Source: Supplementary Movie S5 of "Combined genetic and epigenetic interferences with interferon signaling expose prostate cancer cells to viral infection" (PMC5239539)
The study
The authors use LNCaP cells, a human prostate cancer line, to ask how epigenetic silencing and interferon signalling relate to infection by RNA viruses.

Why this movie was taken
It is one of eight films, under identical imaging settings, of LNCaP cells infected with human metapneumovirus carrying a GFP gene (hMPV-GFP, m.o.i. 0.5), with or without epigenetic drugs and/or interferon alpha. If it is S5, the cells received 5-aza-2'-deoxycytidine (5AC, 20 µM, a DNA methylation inhibitor) alone, from 24 h before infection and during filming. Single panel: grey is phase contrast (cells); green is GFP, made by infected cells, superimposed. Images were taken every 10 min after infection with a 10x objective. The printed clock (h:min:s) runs from 00:00:00 to 24:40:00. Scale bar 100 µm.

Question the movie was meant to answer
Does GFP signal appear in the culture under this treatment, and if so when, in how many cells, and how does it change over time?

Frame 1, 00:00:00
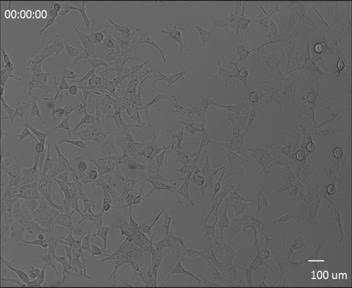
These LNCaP prostate cancer cells have just met the virus, and none visibly makes GFP yet. hMPV is an enveloped virus with a negative-sense RNA genome. Its fusion protein delivers the genome into the cytoplasm, where the viral polymerase must transcribe it before ribosomes can make GFP. The reporter therefore marks viral gene expression rather than entry, and darkness at time zero is expected. At m.o.i. 0.5, random delivery would give about 40% of cells at least one infectious unit.

Infected cells can normally sense viral RNA and secrete interferon, which signals through JAK1/TYK2 and STATs to switch on antiviral genes. In other work, LNCaP cells respond poorly to interferon because both JAK1 copies carry inactivating mutations and because JAK1 and many interferon-stimulated genes are epigenetically silenced (PMC5797546). If this is the 5AC film, the drug has had 24 h to trap DNA methyltransferases and dilute methylation in dividing cells. Demethylation cannot repair mutated JAK1, so the test is whether any defence genes it reactivates can restrain the virus without added interferon.

The culture looks largely viable: most cells are attached and spindle-shaped or branched, with long processes, crowded into a network on one side and sparser on the other. The scattered round cells could be dividing, loosely attached or dying; one frame cannot separate these, or attribute them to the drug.

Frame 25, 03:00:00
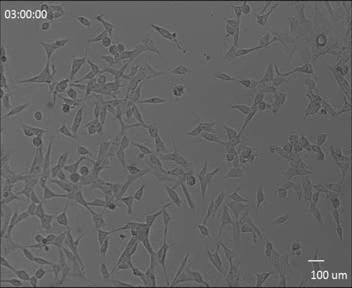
The infected cells are still in the dark early phase: no GFP is visible by 3 h. That is too early to judge restriction, because hMPV must first fuse, transcribe its genome and accumulate GFP, which must then fold and mature.

Meanwhile, the cells pull in their thin, spread edges. Broad, flat cells become compact spindles, gaps open between them, and neighbours stay joined in strands and clusters. The change builds gradually from the first hour, which suggests actomyosin contraction outweighing adhesion. Drifting focus exaggerates it, especially in the sparser region. Its spread across the culture, before any GFP, suggests a shared cause, perhaps the medium change, handling, drug, or trypsin if it was added to activate the fusion protein.

One pair of cells in the dense network appears rounded at both ends of the interval, longer than typical mitotic rounding. In the open central area, a newly lumpy round cell, probably a spindle earlier, could be blebbing or dividing.

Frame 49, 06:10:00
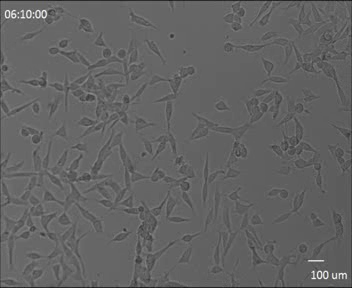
The cells remain in the dark phase at just over 6 h, with no GFP visible. Viral transcription could already be under way below detection. hMPV replicates slowly in other cell lines (PMC4243936), so this still says nothing about restriction.

The contraction described earlier now becomes local collapse. In the lower central network, strands of joined cells fold into a lumpy mass within the first hour, then persist as a thick cord. Tensed neighbours probably pulled each other in once some substrate attachments failed. Virus-driven fusion is unlikely this early, though cell borders inside the mass are hard to resolve.

Elsewhere, cells are not simply retracting: they keep moving, extending processes and exchanging neighbours, so most look viable. The rounded pair stays rounded for much of the interval, becoming rougher and drawing in beside neighbouring spindles without a clear division, which argues further against ordinary mitosis.

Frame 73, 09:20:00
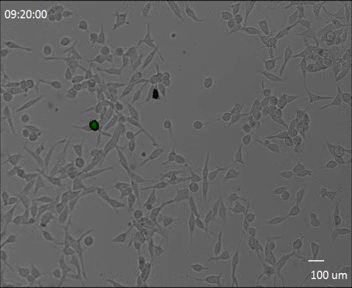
The first infected cell has crossed from hidden viral transcription to detectable GFP. In the upper-left network, one cell shows dark specks at 07:40 and is a solid dark silhouette by about 08:10. It is faintly GFP-positive by 08:40, clearly so by 08:50 and brighter at 09:20. A second cell nearby follows, speckled by 08:20 and solid dark by 08:50. The first cell's sequence suggests the dark stage is weak GFP just above the overlay's threshold, so the second is probably beginning expression too.

The rise over about an hour fits viral polymerase building up mRNA while GFP matures. These cells may have received more genomes or have weaker defences. Two cells among a couple of hundred, far below the predicted 40%, could mean restriction or simply staggered onset.

The lower central cord loosens into smaller clumps and separate cells, supporting reversible crowding over fusion. More GFP-dark cells elsewhere are rounded, so rounding does not track reporter expression.

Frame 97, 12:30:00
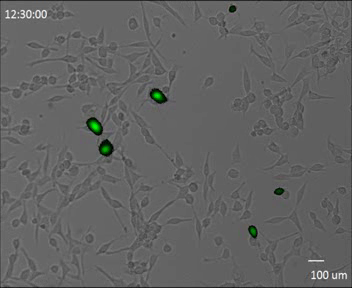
More infected cells are crossing the detection threshold while the early leaders keep accumulating GFP: six are now positive, against one at 09:20. The second leader turns from dark to GFP-positive by 09:50, and later cells repeat that sequence, confirming that the dark stage is weak expression. Each brightens over hours without visible decline, as expected if viral polymerase keeps producing mRNA and stable GFP builds up. Any interferon response in these cells has not shut expression down.

The newcomers are scattered across the culture, so they were probably infected by the original inoculum and differ in genome dose, entry time or defences. One lies beside the first leader, but it begins darkening at 10:20, only about 1.5 h after that leader's GFP appeared, too soon for a new infection cycle to be likely. The apparent enlargement of positive cells is probably spreading overlay glow, not swelling or fusion.

Positive cells remain only a few percent. Most neighbours stay GFP-dark, attached and mobile, so restriction and slow onset both remain possible.

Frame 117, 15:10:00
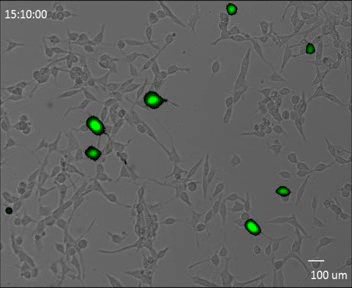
The infected cells keep building GFP, but recruitment has slowed: only one new cell becomes clearly positive, making seven. In the upper-right network it is a faint dark speck at 13:20, a dark spindle at 13:50 and GFP-positive by 14:20. A far-left cell has been dark since 14:40 and is probably next.

Virus-making cells remain motile and adherent. The lower-right leader extends a GFP-filled process at 13:50, draws it in by 14:20 and then brightens. The cell beside the open area gains a dark tail, probably GFP diffusing into a process and just crossing threshold. The lower upper-left cell shows a ragged fringe at 13:00, then compacts but keeps its GFP, so retraction is likelier than lysis. Apparent size therefore partly reflects cell shape as well as overlay glow.

Neighbours touching the longest-positive cells mostly stay dark, so local spread is not evident. The few percent positive fits restriction, but late onset, inefficient entry or a lower effective dose would look similar without an untreated comparison.

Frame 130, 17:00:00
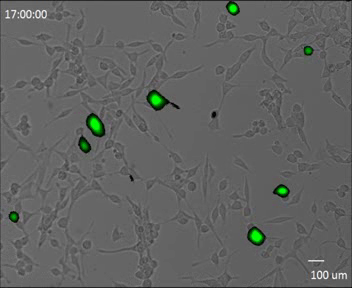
The infection is still recruiting cells slowly while most established cells accumulate GFP. The far-left cell predicted earlier shows its first dim GFP around 15:40 and is clearly positive by 17:00, making eight. In the central open area, a cell at the end of a thin process gains a dark spot by 16:00 and is solid dark by 16:40, so it is probably next. It touches no visible GFP-positive cell, favouring late expression from the inoculum, though free progeny virus is now harder to exclude.

Expression differs between cells: a thin dark streak in the central-left strand stays at threshold throughout, perhaps GFP in a slender cell or process. The upper-right newcomer brightens only modestly, and the lower upper-left cell loses about a fifth of its displayed GFP while the leaders keep gaining. Genome dose, antiviral defences, or GFP spreading into a thinner cell could explain this.

The cell beside the open area shows a dark patch near its process tip by 16:00, then a continuous dark tail, supporting GFP filling the process. The lower upper-left cell elongates and migrates, so viral expression has not stopped motility. Most neighbours remain GFP-dark.

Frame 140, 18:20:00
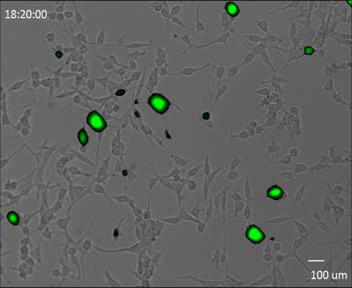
The infection has sped up: a second group of cells is reaching detectable viral expression after the slow recruitment noted earlier. An upper-left cell and one between the early leaders, both dark only since about 17:40, now show dim GFP. The central open-area cell predicted at 17:00 is solid dark and barely tinged with GFP. More cells or cell parts reach threshold between 17:50 and 18:20, including a lower-left cell. The bright cell at the upper-right edge probably moved into view.

Several newcomers lie near the leaders, about 9 h after the first GFP, matching the first cells' delay. Second-round infection is now plausible, though the distant newcomers also fit late expression from the inoculum.

The leader beside the open area loses its dark tail by 17:40, leaving a thin process, so GFP-rich cytoplasm probably withdrew. Dark spots then appear at the ends of its other processes. These could be GFP-filled tips or contacted cells; in human bronchial cells, hMPV can spread through intercellular extensions (PMC5040343). Accumulating GFP argues against complete restriction.

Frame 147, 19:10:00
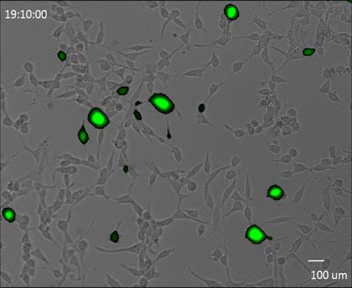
The second group of infected cells is now building up GFP rather than gaining members: no new cell body clearly darkens, but several already at threshold brighten. The central-left streak, now a small compact cell below the early leaders, turns dimly GFP-positive by 18:40 after more than 3 h at threshold. The isolated lower-left cell follows by about 19:00, and the cell between the leaders by 19:10. That makes about 13 positive cells, still only several percent. The lower-left cell touches no positive neighbour, so late expression from the inoculum or free virus fits it better than contact spread. The central open-area cell migrates and changes shape but stays near threshold, suggesting weaker viral expression or slower GFP accumulation. The upper-right cell dims as it lengthens, its peak GFP falling by about a quarter, so not every producer is still rising.

The detached speck beside the lower-right leader becomes continuous with it by 19:00 and dimly GFP-positive, so it was probably the leader's own process, not a new infection. Similarly, the spot below the leader beside the open area gains a thin dark tail toward it, favouring a GFP-filled process, although a contacted cell remains possible. These leaders remain bright and attached, with no visible lysis.

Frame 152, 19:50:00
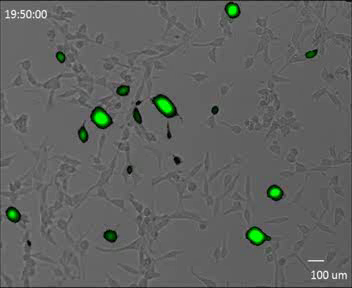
Recruitment has resumed at a low rate while the second group keeps accumulating GFP. A previously GFP-dark cell, just beyond the dark-tipped process of the leader beside the open area, reaches threshold by 19:40 and is more solidly dark by 19:50, so it is probably beginning viral expression. Its position and the leader's long head start make local spread plausible, though no contact is clear. A speck also darkens by 19:20 in the strand below the far-left positive cell. That cell showed GFP only about 3.5 h earlier, less than the first cells' delay, so late expression from the inoculum or free virus is likelier than a full cycle from it.

The cell between the leaders elongates and brightens, and the isolated lower-left cell rounds up while its GFP strengthens. The central open-area cell keeps moving but stays near threshold, and so does the small cell below the leaders, suggesting weak expression. Apparent fading of GFP-dark neighbours coincides with compression, so it is not evidence of lysis.

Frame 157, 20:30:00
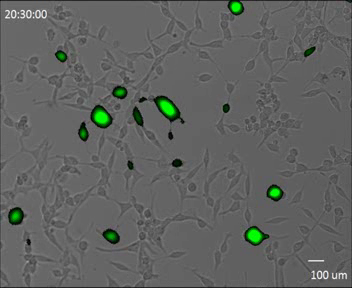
The second group of infected cells keeps converting viral mRNA into GFP, with no clear new recruit. The cell beyond the dark-tipped process enlarges into a compact oval and gains its first dim GFP by about 20:20, roughly 40 min after reaching threshold. That confirms viral expression and makes about 14 positive cells. The central open-area cell moves along between thinly linked neighbours and now shows dim GFP, so its long stall was slow accumulation rather than a complete block. The speck in the lower-left strand stays at threshold. The upper-right cell thins into a narrow spindle, and its peak GFP falls to about 40% of its 17:00 level. Falling expression, loss of GFP, or spreading of the same GFP into a thinner cell could each explain this.

The leader beside the open area is reorganising its processes. The dark stalk below it thins to a pale thread by 20:20, leaving a rounded GFP-containing tip that draws closer. The speck on its other side elongates toward it, and another tip darkens. This favours GFP-rich cytoplasm collecting in swellings along its own processes, though a contacted cell remains possible for the speck. The leader stays bright and attached, and most neighbours remain GFP-dark and intact.

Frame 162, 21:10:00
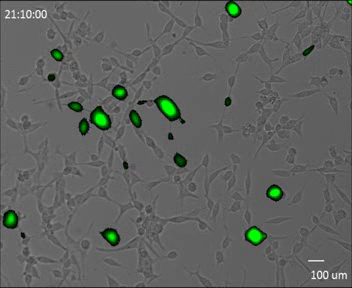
The first leader appears to pass GFP to a neighbour. At 21:00 a GFP-dark spindle touches the leader's flank with its tip; at 21:10 a shortened, clearly GFP-positive cell lies in that spindle's place, still tied to the leader by a thin strand. Earlier recruits spent tens of minutes at threshold, so a standard build-up of transcription fits poorly. In the same 10 min the leader, which had brightened steadily until then, loses about 14% of its displayed GFP, roughly the amount the spindle gains. Ready-made GFP flowing through a bridge, or a pore opened by viral fusion protein, is therefore the likeliest reading. hMPV strains differ in whether they fuse cells (PMC4372586). A producer sliding out from over or under the leader is less likely, because it would have to cover about a cell length in 10 min, faster than tracked producers usually move.

A round upper-left cell follows the usual course, dark by 21:00 and barely GFP-positive by 21:10. The cell beyond the dark-tipped process brightens, and another positive cell edges in at the upper-right corner, making about 17. The speck beside the leader next to the open area joins it as a dark stalk, favouring that leader's own process. Most neighbours remain GFP-dark.

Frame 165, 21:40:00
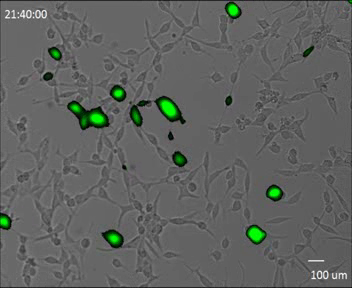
The first leader and its two nearest GFP-positive neighbours are drawing together, while no new cell clearly starts viral expression. By 21:20 the upper neighbour holds nearly twice its 21:10 GFP and the leader about a fifth less than at 21:00, so transfer from leader to neighbour probably continues. A ragged, threshold-level link also joins the trio by 21:20, and by 21:40 their signals meet. The three keep distinct bright centres, and the lower neighbour, which was already expressing for hours, stays much dimmer than the leader and has not yet gained. Free GFP should even out within minutes across wide-open cytoplasm. A narrow pore or bridge to the upper neighbour, with only close contact or overlapping overlay glow at the lower one, therefore fits better than a fully mixed syncytium. Contact still offers a route for local spread.

The round upper-left cell elongates and keeps only dim GFP. The speck below the far-left cell disappears by 21:40, leaving apparently intact cells. My reading of it as a new infection is therefore weaker: it may have been a withdrawn GFP-containing process or expression hovering at threshold. The far-left producer is moving out of view, not dying. Most cells remain GFP-dark.

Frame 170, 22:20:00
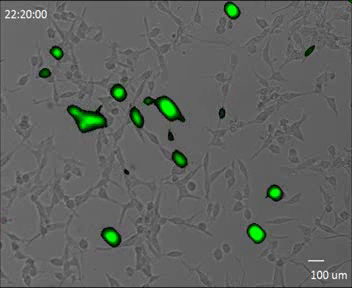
The first leader and its lower neighbour now also look increasingly like cells sharing cytoplasm. The lower neighbour, steady for more than two hours, brightens sharply once in contact: its signal blends with the leader's by 22:00, and by 22:20 one bright core runs through both, with the upper neighbour joined as a dimmer arm. hMPV fusion protein at the cell surface could have opened pores that widened, letting GFP mix. One cell crawling over another beneath overlay glow could look similar, and hidden nuclei leave a syncytium unproven.

The leader beside the open area now carries a rounded, dimly GFP-positive swelling on a continuous stalk, supporting GFP filling its own process, although a connected cell remains possible. The central open-area cell keeps migrating but slips back toward threshold, so its expression remains weak. The central-left cell below the leaders, dimly positive since 18:40, drops back to threshold by about 22:00.

No new cell clearly becomes positive. The upper-left latecomer strengthens to clear GFP, the lower-left leader retracts its pointed end without losing GFP, and the far-left producer leaves view. Most cells remain GFP-dark, so any fusion stays local.

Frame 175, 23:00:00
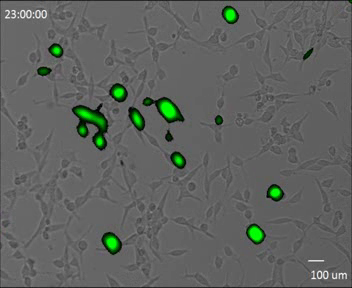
The first leader's cluster is breaking its blended outline back into lobes, so mixing is uneven. It compacts at 22:30, puts out a small lower lobe by 22:40, and by 23:00 is an elongated body with two rounded, GFP-positive lobes on narrow necks. The main body, made of the leader and the upper neighbour that filled at 21:10, stays one continuous bright core, as expected if those two share cytoplasm. The lower lobe keeps its own, dimmer centre, so it is probably the earlier lower neighbour pulling away after at most a limited exchange. It holds about a third more GFP than before contact, which could be transfer or neighbouring overlay glow. Cells that had crawled over one another and are separating remain an alternative.

The right-hand lobe is ambiguous: by 23:00 it occupies the place where a GFP-dark spindle lay at 22:40. A fusion pore could have filled that spindle with ready-made GFP, but an existing producer or process could equally have moved over it.

The central open-area cell recovers clear, dim GFP, so its weak expression continues. The upper-left latecomer stretches into a spindle and stays dim. The central-left speck drops almost below threshold, so its infection is not progressing visibly. Most neighbours remain GFP-dark and attached.

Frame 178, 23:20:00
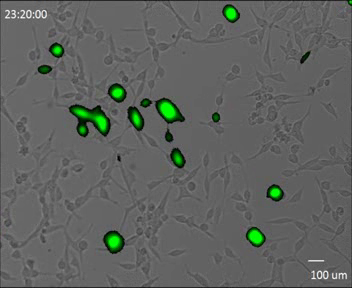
The first leader's cluster draws back together, reversing the separation I described at 23:00. The right-hand lobe loses its neck and merges into the adjoining arm by 23:10. By 23:20 the brightest GFP has shifted from the upper arm into this shortened, thicker part, leaving the upper arm dimmer. The cluster's total displayed GFP changes by only about a tenth, so existing GFP is mostly being moved around rather than made. Cytoplasm flowing through a fused body would do this quickly; infected cells contracting and sliding over one another could too. The left lobe keeps its narrow neck and distinct centre, so complete mixing is not shown. The right lobe withdraws within 10 min, which suits a contracting process better than a filled resident spindle, but no distinct dark spindle is left in its place, so filling is not excluded.

The leader beside the open area refills the stalk to its lower swelling, again favouring one cell's own process. The central-left speck darkens again, so its earlier fading was not a lasting loss; it remains at threshold. The upper-right cell, now a thin spindle, has fallen to about a sixth of its 17:00 peak GFP. The lower-left leader rounds up while staying bright. No new cell turns positive, and most neighbours remain GFP-dark and attached.

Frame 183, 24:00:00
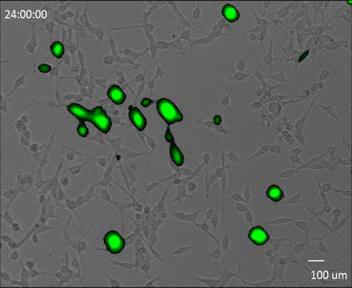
The leader beside the open area and the infected cell below it are becoming joined by a chain of GFP-containing processes. The leader's rounded swelling lengthens downward while the lower cell narrows toward it. Threshold-level GFP first bridges the gap by 23:40, and the link is continuous by 24:00. The lower cell began expressing hours earlier, so this contact did not cause its infection, although an earlier, GFP-invisible contact could have. GFP remains dim in the link and much stronger in the leader, so adhering processes are likelier than wide-open shared cytoplasm. A narrow bridge, which in other cells can carry hMPV material (PMC5040343), cannot be excluded.

The first leader's cluster stays connected, but its upper arm brightens again and a waist separates it from the thicker body. Two bright centres joined by GFP could be one fused body being stretched or two adherent infected cells; full mixing is not shown.

No new cell clearly turns positive, and most producers remain bright and attached; the upper-right spindle is the exception, close to threshold. Most neighbours are still GFP-dark, so closer contact has not yet produced visible wider spread.

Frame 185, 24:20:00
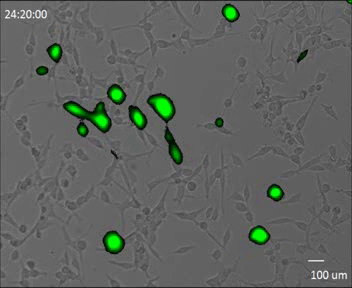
The leader beside the open area pulls its GFP-rich cytoplasm toward the first leader's side. Its side swelling, separate at 24:00, is gone by 24:20, and the cell body now extends a point into that place. This strongly favours one cell's own process over a contacted cell, probably through actomyosin drawing the body along an anchored process.

As the body shifts, its downward link thins to a broken, threshold-level thread, while the lower swelling becomes broadly continuous with the cell below. The swelling I assigned to the leader may therefore belong to the lower cell, or have been left joined to it. Wide-open cytoplasmic sharing between the two cells looks less likely.

The first leader's cluster lengthens its upper arm and raises a new lobe, while the neck to its small lower lobe frays. The lower lobe's detachment fits a separate infected cell; the upper arm stays joined to the leader. A GFP-dark spindle is again distinct below the cluster, near where the right-hand lobe reached at 23:00, so that lobe may have covered a spindle rather than filled it. No new cell clearly turns positive; most producers stay bright and attached, and most neighbours remain GFP-dark.

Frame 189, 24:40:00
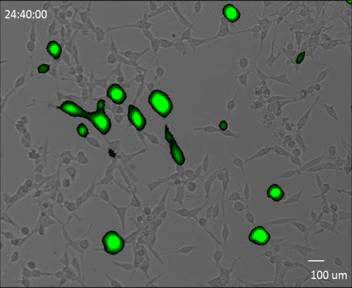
Two infected cells end the film by pulling free of their neighbours. The leader beside the open area draws its point in and becomes a smooth oval, and its thread to the cell below is gone by 24:30. The swelling stays with that lower cell; since it had been tethered to the leader for hours, leader cytoplasm was probably left attached there. The small lower lobe of the first leader's cluster is also free by 24:30 and keeps its GFP, which fits a separate infected cell. The leader's upper arm, the neighbour that filled at 21:10, remains joined, so limited local fusion is still likely.

The upper-right cell shortens and thickens, and its peak GFP rises severalfold from its 24:00 low. Its long fade was therefore at least partly GFP spread thin in a narrow spindle, not simple loss. The long-stalled central-left streak thickens into a compact dark body by 24:30, probably gathering its GFP by rounding, but stays at threshold.

No new cell turns positive. After nearly 25 h, about 16 producers remain attached among mostly GFP-dark neighbours, without visible lysis; in other work, hMPV-GFP also infects LNCaP cells without extensive death within 48 h (PMC5797546). Restriction is therefore incomplete at most, and without untreated cells the low frequency cannot be credited to 5AC.

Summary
HMPV-GFP cells shine only after the virus has fused, its polymerase has transcribed the genome and GFP has matured, so GFP reports viral gene expression. For over 8 h the LNCaP cells showed none, while they retracted broad edges into spindles and strands but stayed mostly attached and motile. The first cell became GFP-positive at 08:50. Scattered others followed, giving six by 12:30 and seven at 15:10, probably infected by the original inoculum. A second group reached threshold from about 17:40, often near early producers, bringing the count to about 13 at 19:10 and 17 at 21:10. Most producers accumulated GFP for hours, moved, reshaped and extended GFP-filled processes, without visible lysis; a few dimmed. At 21:10 a GFP-dark spindle touching the first leader filled with GFP within 10 min while the leader lost about 14%, probably a direct transfer. The leader and its neighbours then blended and partly separated; by 24:40 the lower neighbour was free but the upper one still joined. About 16 producers remained in view among mostly GFP-dark cells.

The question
Yes: GFP appears, first at 08:50, in a small, slowly growing minority. None is visible at 00:00, seven cells are positive at 15:10, about 14 by 20:30 and about 16 at 24:40, after some moved into or out of view. That is several percent of visible cells, below the roughly 40% expected from m.o.i. 0.5. Individual signals mostly rise and persist, though the lower upper-left cell loses over a third before contact, and the upper-right cell fades about tenfold before partly recovering as it thickens. The movie answers onset and time course clearly, and numbers approximately, because cells overlap, move and must cross a display threshold. It cannot by itself show whether 5AC restricts infection. In companion films, matched to conditions by file order only, the presumed untreated culture first shows GFP at a similar time and ends with about 39 GFP bodies, interferon alone with about 100, and 5AC plus interferon with three. That is compatible with partial restriction here and stronger restriction with interferon, but single fields differing in density and scale bar are weak evidence.

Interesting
1. The second group appears about 9 h after the first GFP, close to the first cells' own delay. This could be progeny infection or late primary expression; confidence is moderate for the timing, low for spread. Adding neutralising antibody or a fusion inhibitor after entry, with cell tracking, would separate them.

2. GFP seems to pass between cells: at 21:10 a spindle fills without the usual dark stage as the touching leader dims by a similar amount. A pore opened by viral fusion protein, or a bridge, could do this; confidence in GFP transfer is moderate, in a lasting syncytium low. Nuclear and membrane labels, a second cytoplasmic dye and photobleaching could test it, and would show whether viral genomes pass too.

3. Producers differ strongly: the central open-area cell hovers near threshold for hours and the central-left cell turns dimly positive and falls back, while the leaders brighten. The upper-right cell dims as a thin spindle and brightens as it thickens, so shape explains part of the difference. Genome dose, or uneven demethylation and defence gene activity, could explain the rest. LNCaP JAK1 is mutated as well as silenced (PMC5797546), so reactivated genes might act without normal JAK1 signalling. Confidence is high for the difference, low for its cause. Single-cell viral RNA and interferon-stimulated gene measurements, with and without restored JAK1, would help.

